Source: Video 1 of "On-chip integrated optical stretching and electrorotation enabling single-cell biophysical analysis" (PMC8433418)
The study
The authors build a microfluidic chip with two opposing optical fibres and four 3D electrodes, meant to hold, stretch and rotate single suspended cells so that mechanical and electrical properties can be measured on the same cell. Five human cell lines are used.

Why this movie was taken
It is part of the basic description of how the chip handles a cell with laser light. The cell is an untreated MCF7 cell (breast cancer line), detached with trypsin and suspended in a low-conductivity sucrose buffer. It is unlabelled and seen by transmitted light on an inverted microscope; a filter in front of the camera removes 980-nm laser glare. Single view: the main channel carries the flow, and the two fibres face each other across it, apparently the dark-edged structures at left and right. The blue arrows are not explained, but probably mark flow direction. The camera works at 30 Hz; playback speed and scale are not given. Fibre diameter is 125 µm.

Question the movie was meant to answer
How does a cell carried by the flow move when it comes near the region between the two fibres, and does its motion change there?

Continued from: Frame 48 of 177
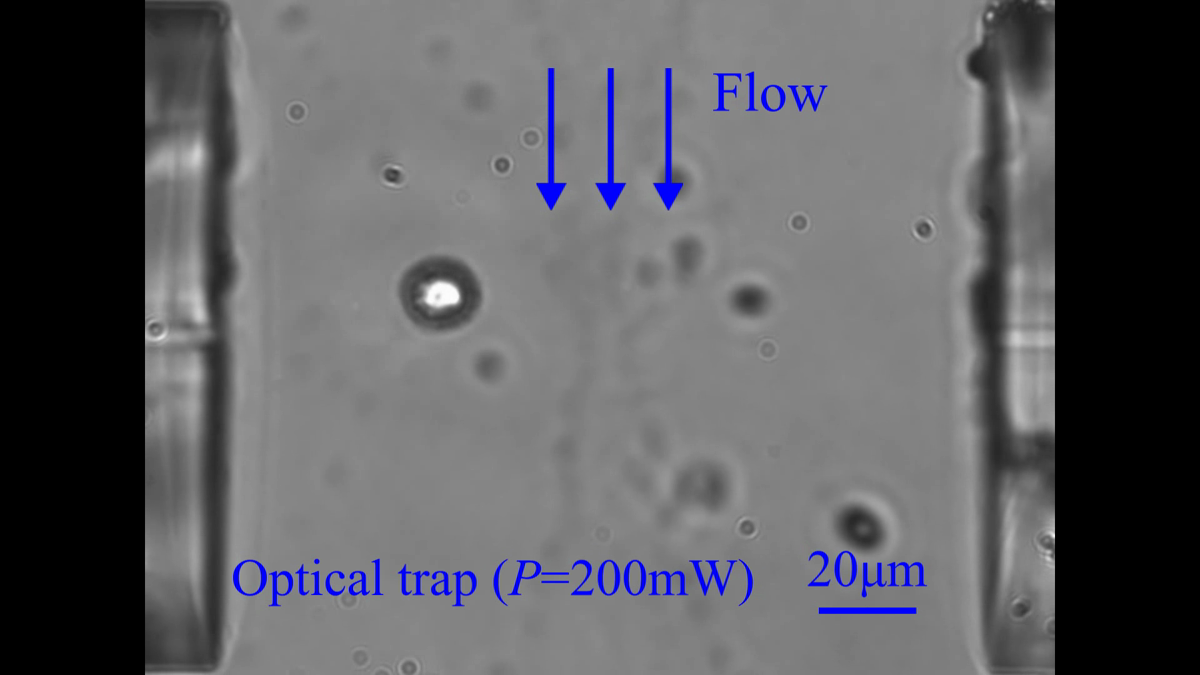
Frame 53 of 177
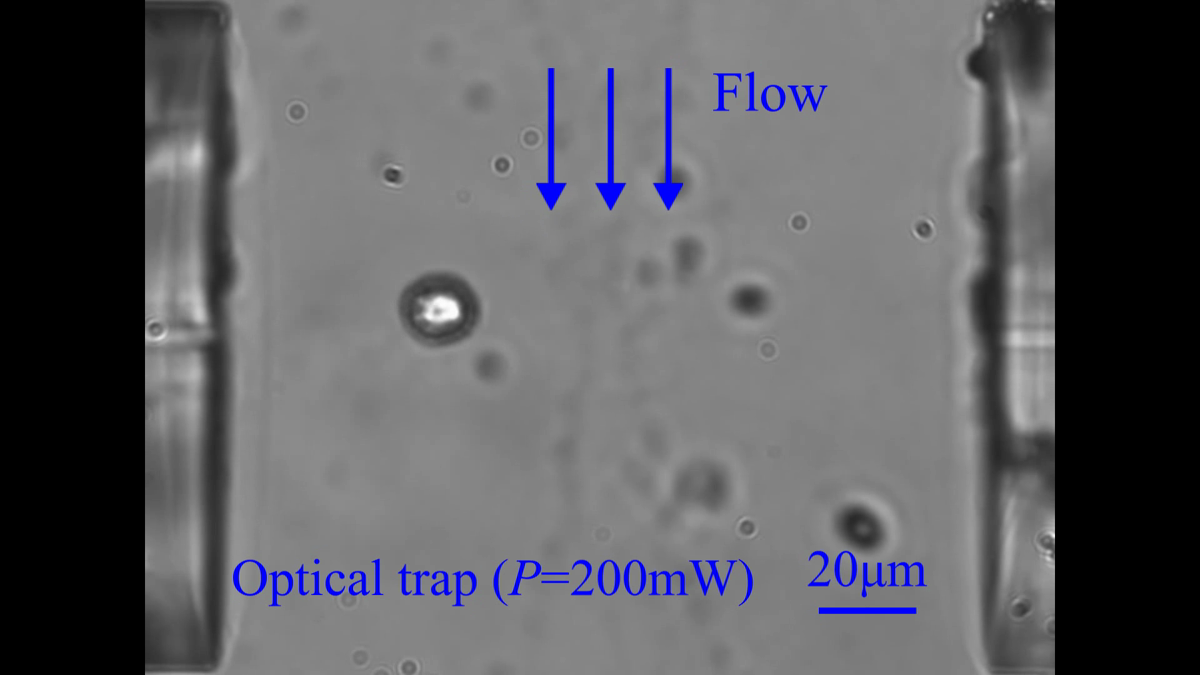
The MCF7 cell is speeding up as it enters the beam region, the best sign so far that light is adding to the flow. It advances about 3.1 µm over five frames. The last step covers an omitted camera frame, but even after allowing for that the speed climbs steadily, from about 12 to 19 µm/s, so the acceleration is real.

The cell's centre is now about 6 µm from the fibre axis, and its leading edge has crossed it by about 2 µm. Light refracted through this off-centre cell should draw it toward the axis. Only a piconewton or two beyond flow drag would be needed, although rising into a faster layer could also speed it up. There is a third possibility: the large defocused body overtakes the cell in just these frames and might briefly drag it along, if it passes close enough in height.

Sideways drift has stopped, strengthening the hint that its path has changed. The bright centre keeps changing, perhaps through rotation or a height shift, while the rim stays nearly round without visible stretching. Slowing near the axis would separate trapping from faster flow.

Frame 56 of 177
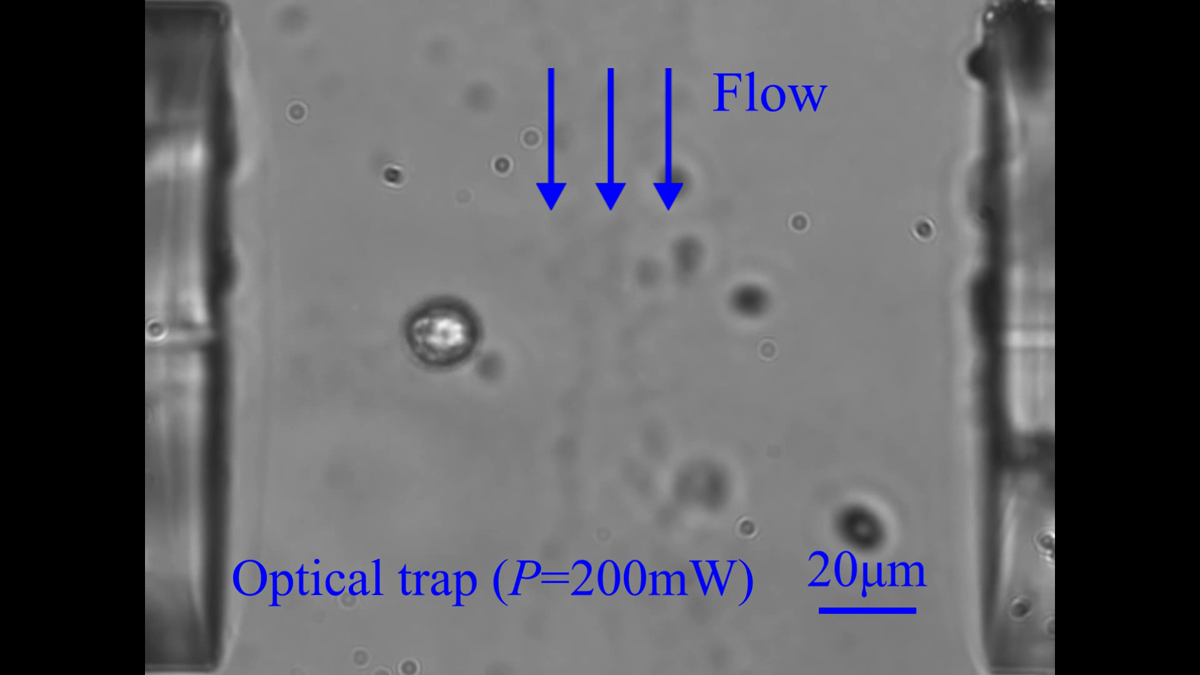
Optical forces are now probably drawing the MCF7 cell into the beam, because it accelerates sharply just where the light should be strongest. It advances about 4.8 µm in three frames, and its steps grow from roughly 0.8 to 1.6 to 2.5 µm, none of them at an omitted camera frame. At 30 Hz the last step is about 75 µm/s, against an earlier cruise of about 10. The cell's centre is now within about 2 µm of the fibre axis.

The defocused body that overtook the cell is by now some 30 µm ahead, so its wake should be weakening while the cell still speeds up. That makes a passing drag a poor explanation.

The cell's rim also thins and its internal texture sharpens, suggesting a change in height rather than only rotation. The beam may be lifting it from its slow, probably near-floor layer into faster flow, so drag and optical attraction could both add speed. If light alone provided the extra push, about 10 pN would suffice.

The outline stays nearly round, so I see no clear stretching. Trapping is not yet shown, because the cell has not slowed.

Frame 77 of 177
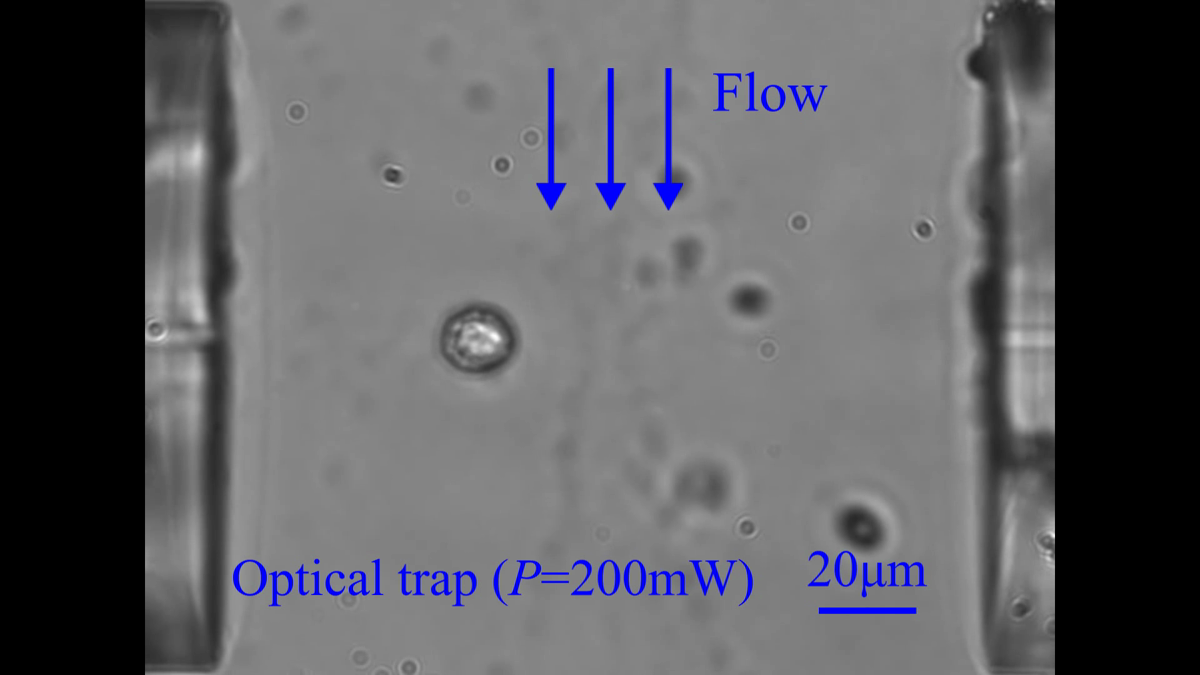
The dual-beam light now captures the MCF7 cell: it stops moving downstream and is instead pushed along the fibre axis. In the first two or three frames it covers the last micrometre or so to the axis, then holds that line for the rest of the interval. The flow has not stalled: the large defocused body continues downstream at roughly 150 µm/s and leaves the view just after the cell has halted. Transverse optical confinement therefore probably balances the drag on the cell.

Over the 21 frames the cell also travels about 7 µm across the flow, away from the nearer fibre and toward the midpoint. Counting omitted camera frames, this is a fairly steady 9 µm/s or so, needing a net push of only 1–2 pN. The nearer fibre's less-spread beam probably exerts more scattering force, which should balance near midway if powers match. The cell is still about 25 µm short of that point.

Once held, the cell turns over its inner texture and its outline lengthens by about 2% along the axis. Slow rotation of a slightly oval cell could do both; a small optical stretch is also possible.

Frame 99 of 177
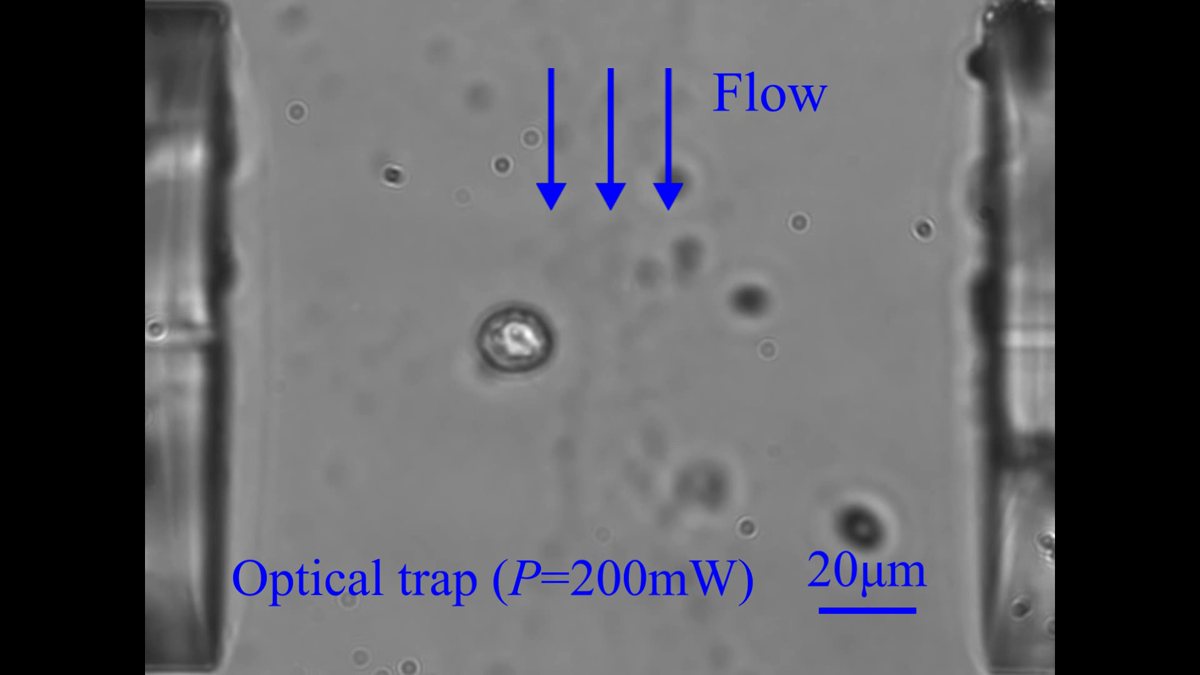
The optical trap keeps the MCF7 cell on the fibre axis and goes on carrying it toward the midpoint, so transverse confinement is still resisting the flow. Across 22 frames the cell travels about 7.6 µm along the axis, while its downstream position stays within roughly a pixel. It is now about 18 µm short of midway.

Counting omitted camera frames, the cell averages about 8 µm/s, covering more ground in the first half than in the second, roughly 9–10 then 7 µm/s. That slowing is what a shrinking imbalance between the two scattering forces should give, though the difference is only a few pixels and the cell has not reached balance.

The bright internal texture keeps rearranging, and the outline becomes about 2% longer along the axis again, some 4% since capture, with almost no change across it. The two changes together fit an oval cell slowly turning its long axis toward the beams; a small optical stretch cannot be excluded. The faint blurred bump at the cell's trailing, downstream rim is not a bleb: it is the blurred particle that lay fixed just ahead of the cell when it arrived, and the cell is now moving past it.

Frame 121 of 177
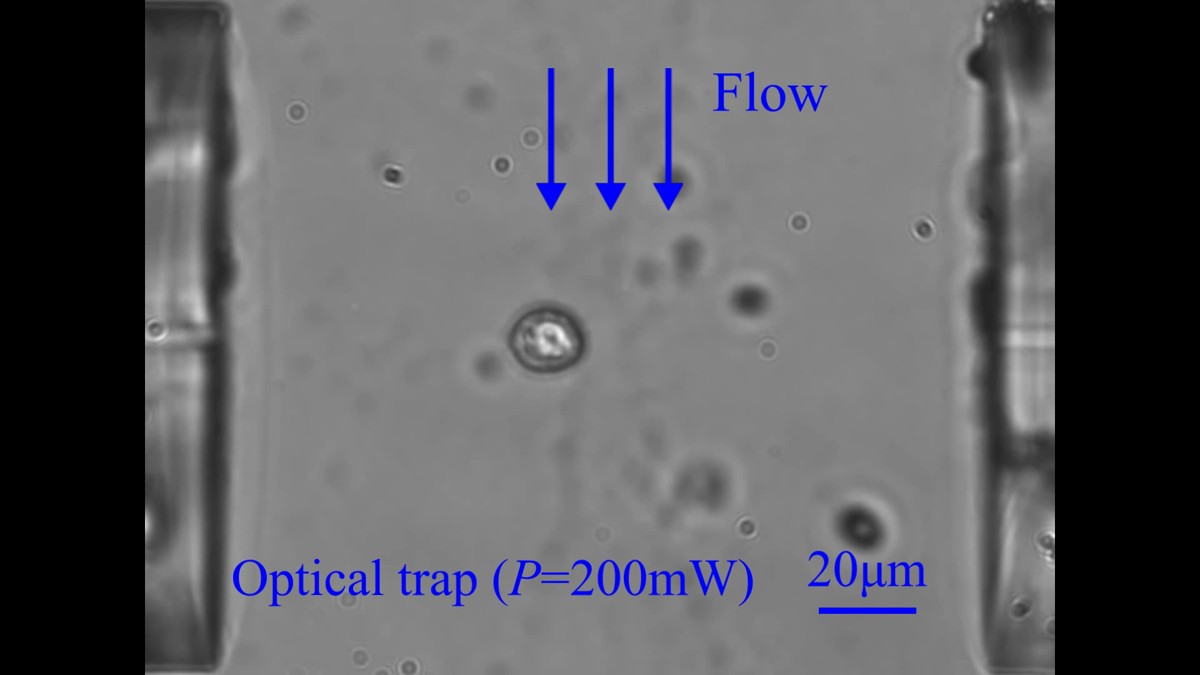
The optical trap still holds the MCF7 cell on the fibre axis while unequal scattering forces carry it toward midway. It travels about 6.6 µm along the axis in 22 frames, with no measurable downstream slip, and is now about 11 µm short of the midpoint.

Counting omitted camera frames, it moves at just under 8 µm/s, needing a net push of 1–2 pN. It is only slightly slower in the second half of the interval than in the first, so the decline is gentle.

The flow is clearly running. An extremely faint, broad shadow, probably a body far from the focal plane, sweeps past close to the held cell and out downstream at well over 100 µm/s. A dark, strongly refracting body also creeps downstream over the nearer fibre.

The cell leaves the blurred stuck particle behind. Because the cell had overlapped this blurred object without catching on it, the two lie at different heights, which fits a cell held clear of that wall. The inner texture now stays almost the same and the outline hardly lengthens further, so the cell seems to have settled into a fixed orientation.

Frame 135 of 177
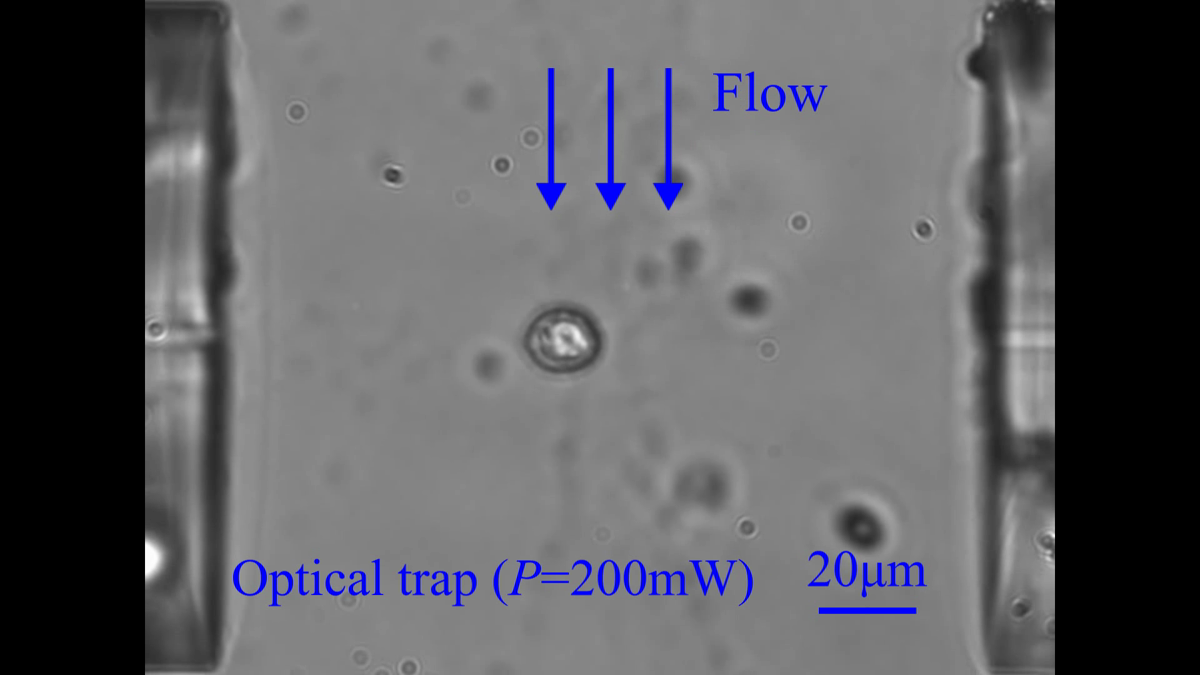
The optical trap keeps carrying the MCF7 cell toward midway, now more slowly, as expected when the two fibres' scattering forces approach balance. The cell covers about 3.2 µm in 14 frames, roughly 6 µm/s once omitted camera frames are counted, against nearly 8 before, and is about 8 µm short of the midpoint. Its pace is even within this interval, but the decline since capture from about 9 to 8 and now 6 supports the shrinking-imbalance explanation. The net push needed is only about 1 pN.

Transverse confinement still holds, with no measurable downstream slip, although the flow is running. A strongly defocused body, perhaps a cell at another height, enters the open channel and moves some 30 µm downstream at roughly 110 µm/s. The refracting body overlying the nearer fibre, perhaps another cell or a bubble, moves about 7 µm meanwhile. Neither gives the flow speed at the trapped cell's own height.

The cell's inner texture and outline stay almost unchanged, so this power transports the cell without progressive stretching of its cortex.

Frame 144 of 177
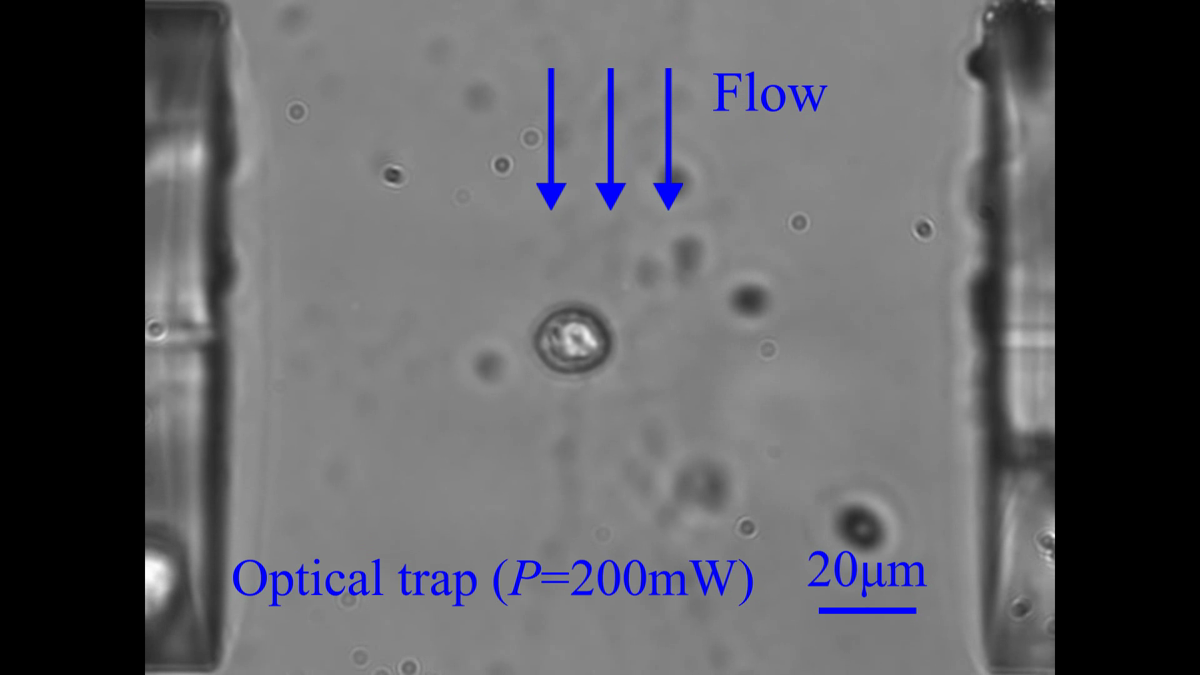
The optical trap still holds the MCF7 cell on the fibre axis while a small residual scattering force nudges it toward midway. The cell moves about 2 µm along the axis in nine frames, with no measurable downstream slip, and is now about 6 µm short of the midpoint. Counting omitted camera frames, that is again between 5 and 6 µm/s, so the slowing has not visibly continued, although a pixel or two would hide a small decline.

The flow is still running. The strongly defocused body in the open channel travels about 44 µm downstream, roughly 120 µm/s, passing beyond the held cell, and the refracting body overlying the nearer fibre advances another 3–4 µm. If the trapped cell met a similar flow, confinement would be resisting some 15–20 pN of drag, but the flow at its own height is unknown.

The cell's inner texture is almost unchanged, so it keeps its orientation, without measurable stretching of its outline.

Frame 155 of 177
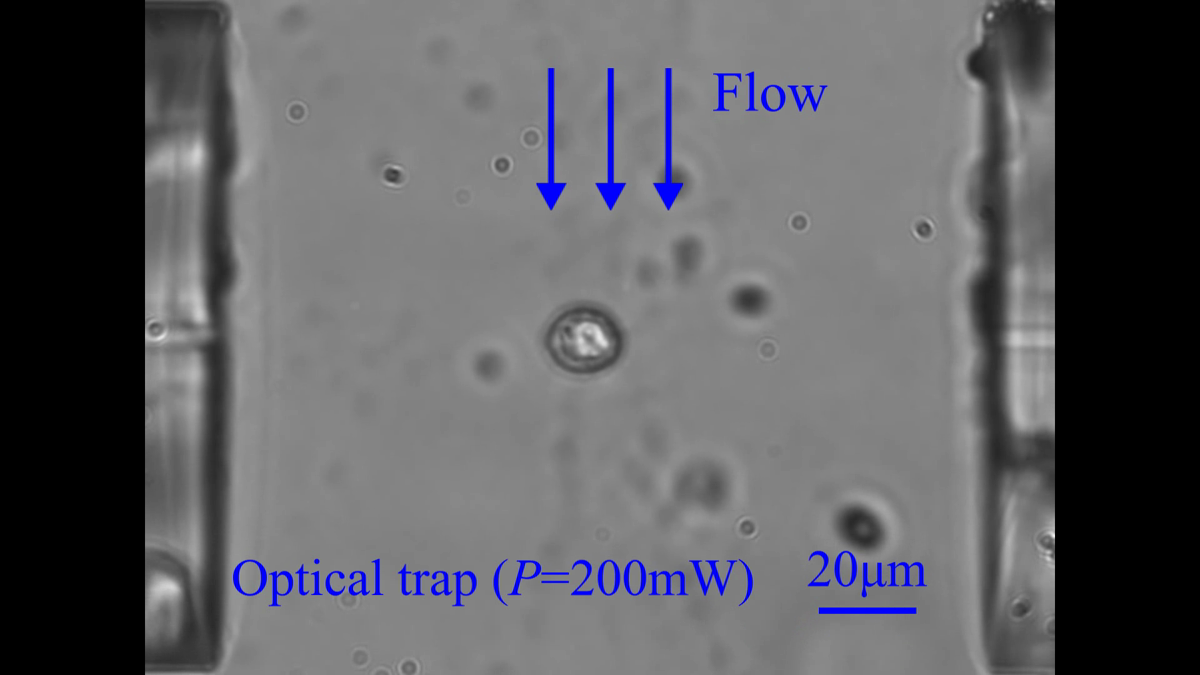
The optical trap is carrying the MCF7 cell steadily through the last few micrometres toward midway while holding it against the flow. The cell moves about 2.4 µm along the fibre axis in 11 frames, with no measurable downstream slip, and is now roughly 4 µm short of the midpoint. Counting omitted camera frames, that is still about 5–6 µm/s, so a net scattering force of about 1 pN remains. If the fibres' powers differ, the real balance point may lie beyond midway.

The flow clearly persists: the defocused body in the open channel continues some 50 µm downstream, still at about 120 µm/s, while the body overlying the nearer fibre advances about 5 µm. This strengthens the case that light, not stalled flow, holds the cell, although drag at its own height remains unknown.

The inner texture and the outline's proportions barely change, so the cell keeps its orientation and its cortex shows no progressive stretching.

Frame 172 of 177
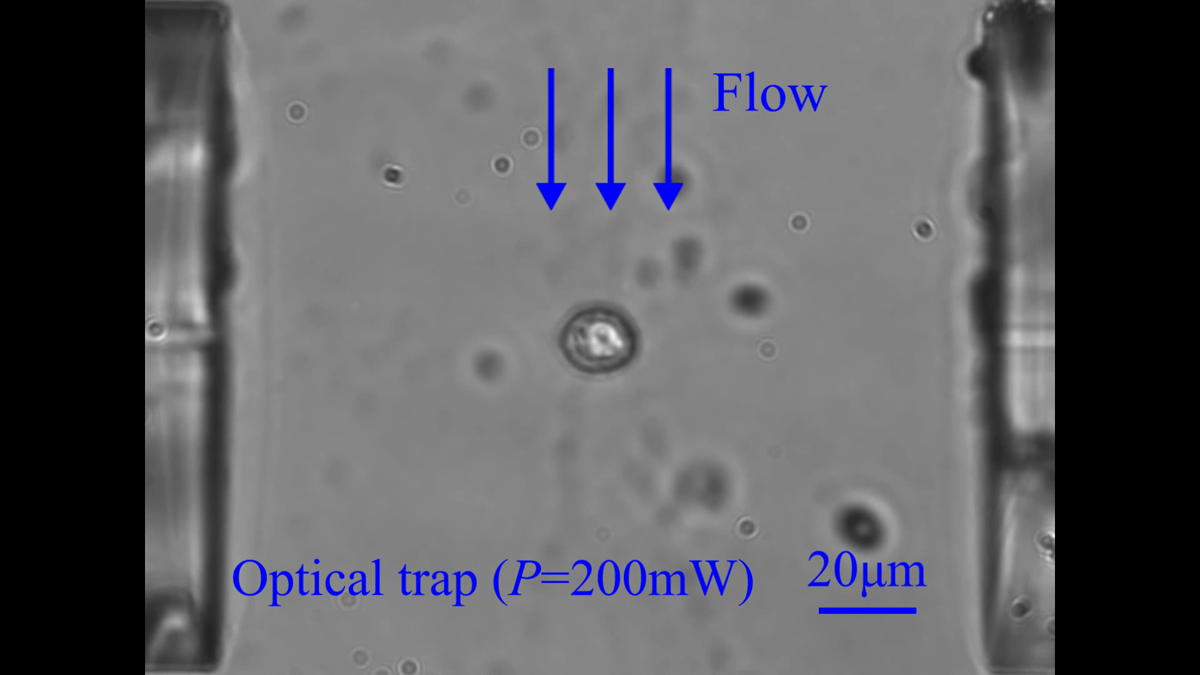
The optical trap brings the MCF7 cell almost to midway between the fibres, but the scattering forces are not yet balanced because the cell is still moving. It travels about 3 µm along the fibre axis in 17 frames, at a steady pace and with no measurable downstream slip, and is now within about 1–2 µm of the midpoint. Counting omitted camera frames, that is roughly 4–5 µm/s, needing a net push of slightly under 1 pN.

Since capture the speed has fallen from about 9 to 4–5 µm/s, which supports a shrinking imbalance. Yet it is not approaching zero at midway, so the true balance point probably lies several micrometres or more beyond it, as would happen if the nearer fibre delivers more power or the beams are slightly misaligned.

The body overlying the nearer fibre advances another 8 µm or so downstream, so flow persists there. The cell's inner texture and proportions are nearly constant: transport and confinement in a fixed orientation, without further lengthening.

